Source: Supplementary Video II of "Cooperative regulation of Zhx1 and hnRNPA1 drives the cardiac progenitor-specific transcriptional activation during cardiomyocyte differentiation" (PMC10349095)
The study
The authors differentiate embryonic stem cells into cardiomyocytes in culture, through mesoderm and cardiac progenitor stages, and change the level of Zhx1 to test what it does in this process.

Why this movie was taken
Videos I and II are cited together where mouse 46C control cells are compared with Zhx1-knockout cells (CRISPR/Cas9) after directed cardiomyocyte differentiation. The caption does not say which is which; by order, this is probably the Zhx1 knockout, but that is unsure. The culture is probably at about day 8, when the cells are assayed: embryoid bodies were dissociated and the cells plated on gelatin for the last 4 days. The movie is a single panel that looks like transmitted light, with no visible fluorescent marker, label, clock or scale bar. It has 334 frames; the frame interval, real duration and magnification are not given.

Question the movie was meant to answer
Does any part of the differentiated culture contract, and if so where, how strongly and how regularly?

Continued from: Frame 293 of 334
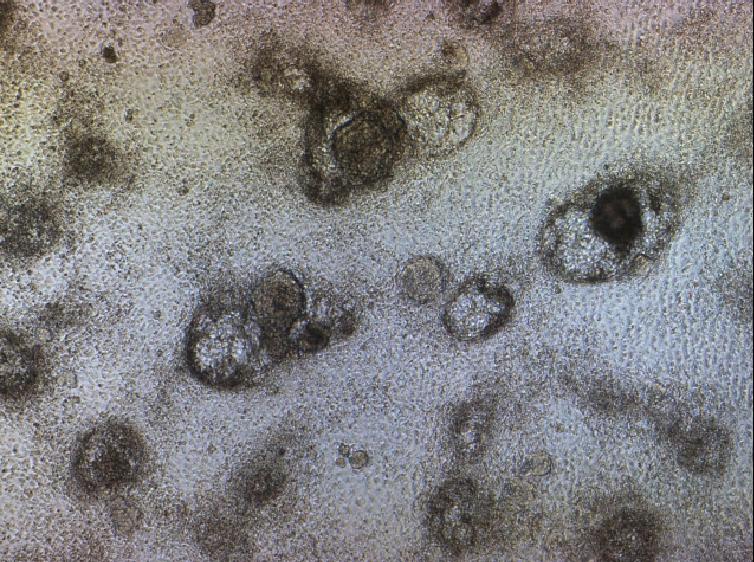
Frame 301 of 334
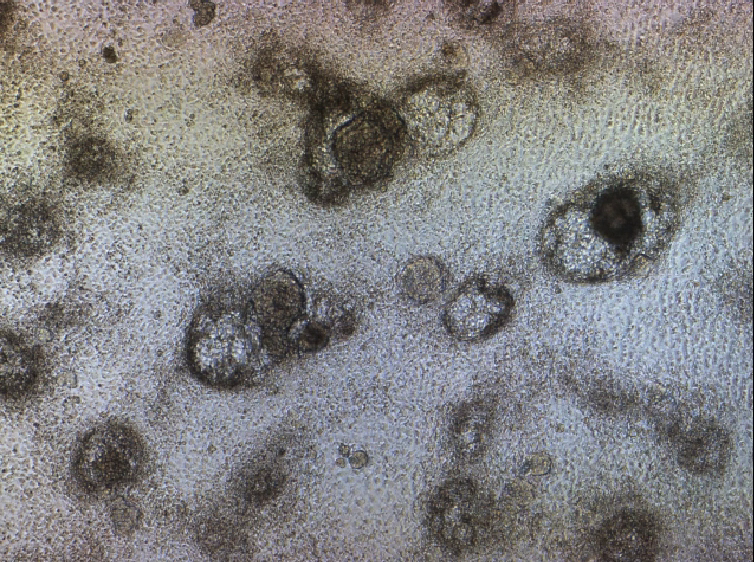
The mound in the largest cluster rests while the second cluster beats. The second cluster's rounded mound and lobe began to shift at frame 290; at frame 294 they move strongly and in a different direction, and they return at frame 298. A similar two-stage movement was caught at frames 8 to 12 and 149 to 154. It may mean that one part of this cluster shortens slightly before the rest, as a contraction spreading through coupled cells would, though images about four frames apart cannot establish the path.

The large cyst beside this cluster is tugged along by a small fraction of the movement, showing that the contractile tissue is mechanically attached to it. At frame 298 the small mound near the field's edge also contracts.

The mound's rest is expected, since its last onset was at frame 272 and it usually waits 27 to 40 frames. The dense core and the round neighbour of the small cyst are quiet as well, and the open sheet does not move.

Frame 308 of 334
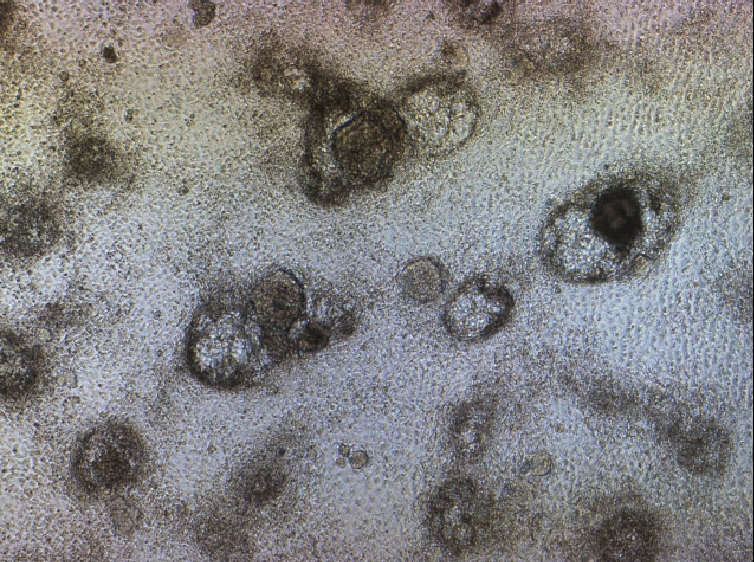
The round neighbour of the small cyst contracts in this interval, beginning at frame 303 and strongest at frame 307, while the mound in the largest cluster stays relaxed. The neighbour's edges draw toward its centre and its interior darkens, as in its earlier beats. It is still tightened at frame 308. Its last three intervals have all been about 39 frames, so its pacemaker has become steadier after the longer pauses of 48 and 54 frames seen before.

The small mound near the field's edge relaxes at frame 303. The second cluster and the dense core are at rest.

The mound in the largest cluster last began to contract at frame 272, so at frame 308 it has waited 36 frames, still within its usual range; nothing suggests a pause or failed beat. The small cyst next to the contracting neighbour is tugged only faintly, and the sheet beyond it not at all, so this beat also stays within one aggregate.

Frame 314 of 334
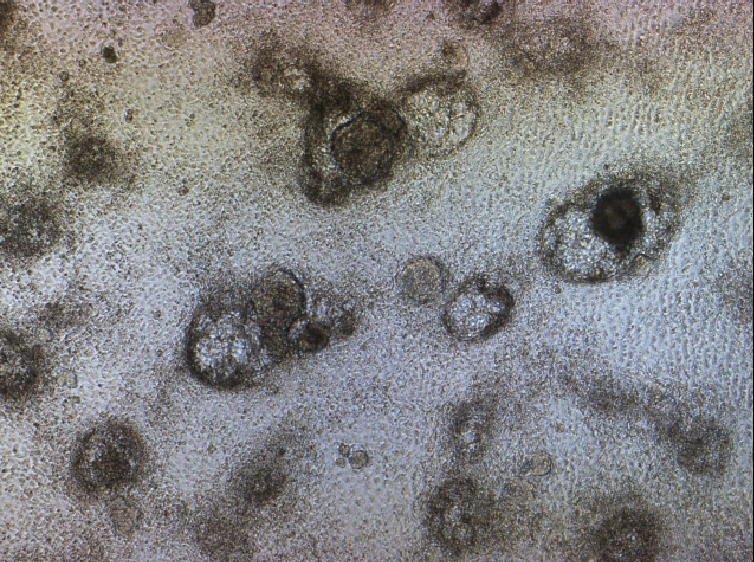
The mound in the largest cluster contracts at frame 312, 40 frames after its last onset, and is still shortened at frame 314. Its edges draw inward and it darkens slightly, as in the earlier beats, so the same cells keep their slow, moderately variable rhythm.

The dense core shifts at the same step, for the third beat in a row, after earlier beats in which the two were well out of step. Both have just had intervals of about 30 and then 40 frames. Two similar rhythms may simply be passing through the same phase, but matching changes of interval also raise the possibility that a signal now links them through tissue that does not visibly move. The core moves bodily toward one side of its cyst, while the mound shortens toward its own centre, so a single vibration would not explain both.

The round neighbour of the small cyst relaxes at this same frame, 312, and the second cluster is quiet, so the link, if real, does not include the whole culture.

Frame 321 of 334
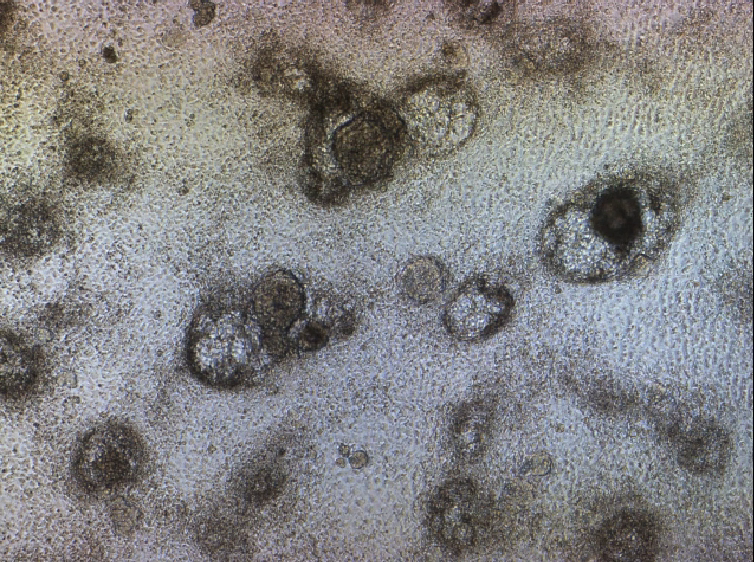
The mound in the largest cluster relaxes at frame 316, completing the contraction that began at frame 312, and then rests through frame 321. The recoil is coherent and returns the mound to its resting shape, as in its earlier beats.

The dense core returns over frames 316 to 319, slightly after the mound. The shared onset and near-shared return keep open the idea that the two are now linked, though chance alignment of similar rhythms remains as likely.

The second cluster starts to move at frame 316 and shifts most strongly at frame 319, where it holds through frame 321. It begins as the other two relax, about 26 frames after its last onset, and so continues its own faster rhythm. A refresh of the video coding would not move three aggregates in different directions at different times, so separate groups of contractile cells, most likely cardiomyocytes, explain this better. The round neighbour of the small cyst and the open sheet stay still.

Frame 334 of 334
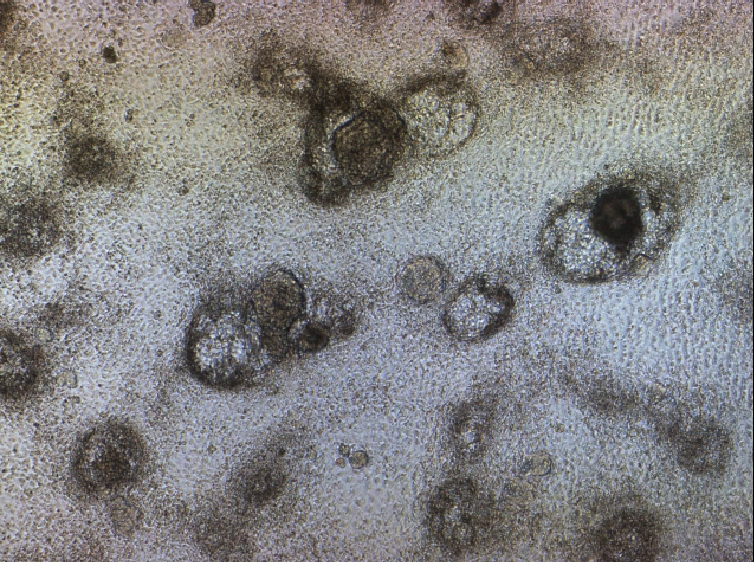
The culture ends with its main aggregates between beats. The second cluster relaxes at frame 324, and the small mound near the field's edge gives a modest contraction at frames 324 to 329. The mounds of the largest cluster, the dense core and the round neighbour of the small cyst rest through frame 334; the largest mound last began to contract at frame 312, so its next beat is not yet due.

Over the movie this mound has contracted ten times, about every 34 frames, the second cluster about every 28, the core about every 36 and the round neighbour about every 41. Each returned to its starting shape. The shortenings are small, about one to two hundredths of each aggregate's width, and they fade within less than a mound's width, leaving the open sheet still.

The culture therefore contains several independent, rhythmic contractile groups, probably cardiomyocytes. If this is the knockout, Zhx1 is not essential for contraction to appear. Quiet cardiac cells could still lie in the sheet, and one unlabelled field cannot exclude that.

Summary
The culture is a dense sheet of differentiating mouse embryonic stem cell derivatives carrying thick mounds and probable fluid-filled cysts. Several aggregates beat throughout the movie, each on its own schedule, while the open sheet between them stays still. In each, tissue shifts within one refresh of the picture, holds for about one or two refreshes and recoils, most plainly drawing toward its own centre in the largest cluster's mound and the round neighbour. Cardiomyocytes are the likeliest cause: pacemaker depolarisation, calcium release and sarcomere shortening, with gap junctions joining the cells inside an aggregate. No marker confirms this.

The mound in the largest cluster contracts ten times, beginning at about frames 8, 42, 76, 106, 145, 172, 212, 242, 272 and 312. The second cluster beats twelve times, about every 28 frames. The dense core moves nine times, about every 36 frames, and the round neighbour of the small cyst contracts eight times, about every 41. A small mound near the field's edge beats less regularly, and a few spots twitch very weakly. All return to their resting shape, with no lasting growth, collapse or migration.

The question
The movie answers it: yes, parts of the culture contract, locally, weakly and fairly rhythmically. At least five separate aggregates beat. Peak movement is about one to two hundredths of an aggregate's width, and it fades within less than a mound's width, with only faint tugging of attached cysts. The largest mound's intervals run from 27 to 40 frames and the round neighbour's from 34 to 54. The picture refreshes only about every four frames, with a few longer freezes, so twitch duration and small interval differences are not resolved, and rates in beats per minute cannot be given.

Video I, probably the control, looks different. Most of its sheet moves together, in eleven beats 42 to 52 frames apart; about three quarters of the field shifts by more than half a pixel, against about 5 percent here. If this movie is the knockout, contraction survives but is confined to uncoupled islands. That would fit fewer cardiomyocytes, or poorer connection between them. The genotype order is inferred, magnification and timing may differ, and one field of each cannot show that Zhx1 loss is the cause.

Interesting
First, the islands keep separate rhythms. They may be electrically isolated by non-cardiac cells, or by weak connexin 43 coupling. I am confident of the separate timing, not of its cause. Calcium imaging at a known rate, with cardiac troponin T and connexin 43 staining in control and knockout, would tell few cardiomyocytes from uncoupled ones.

Second, the dense core moves with a beat, and for the last three beats, from frames 242, 272 and 312, it starts in step with the largest cluster's mound after long being out of step. Similar rhythms drifting into phase is the simpler reading; a hidden conducting path is possible. A longer recording, and cutting the sheet between them, would test this. The core's movement shows that it is contractile or attached to contractile tissue, although dying cells inside it are not excluded.

Third, beating tissue lies against cysts. In other work, cystic embryoid bodies contain endoderm resembling embryonic definitive endoderm, and contracting cardiomyocytes also form in them [PMC4454777]. Endoderm may therefore support the cardiac islands here, a guess of low confidence. Staining for FOXA2 and SOX17 beside troponin T would show whether the two tissues adjoin.

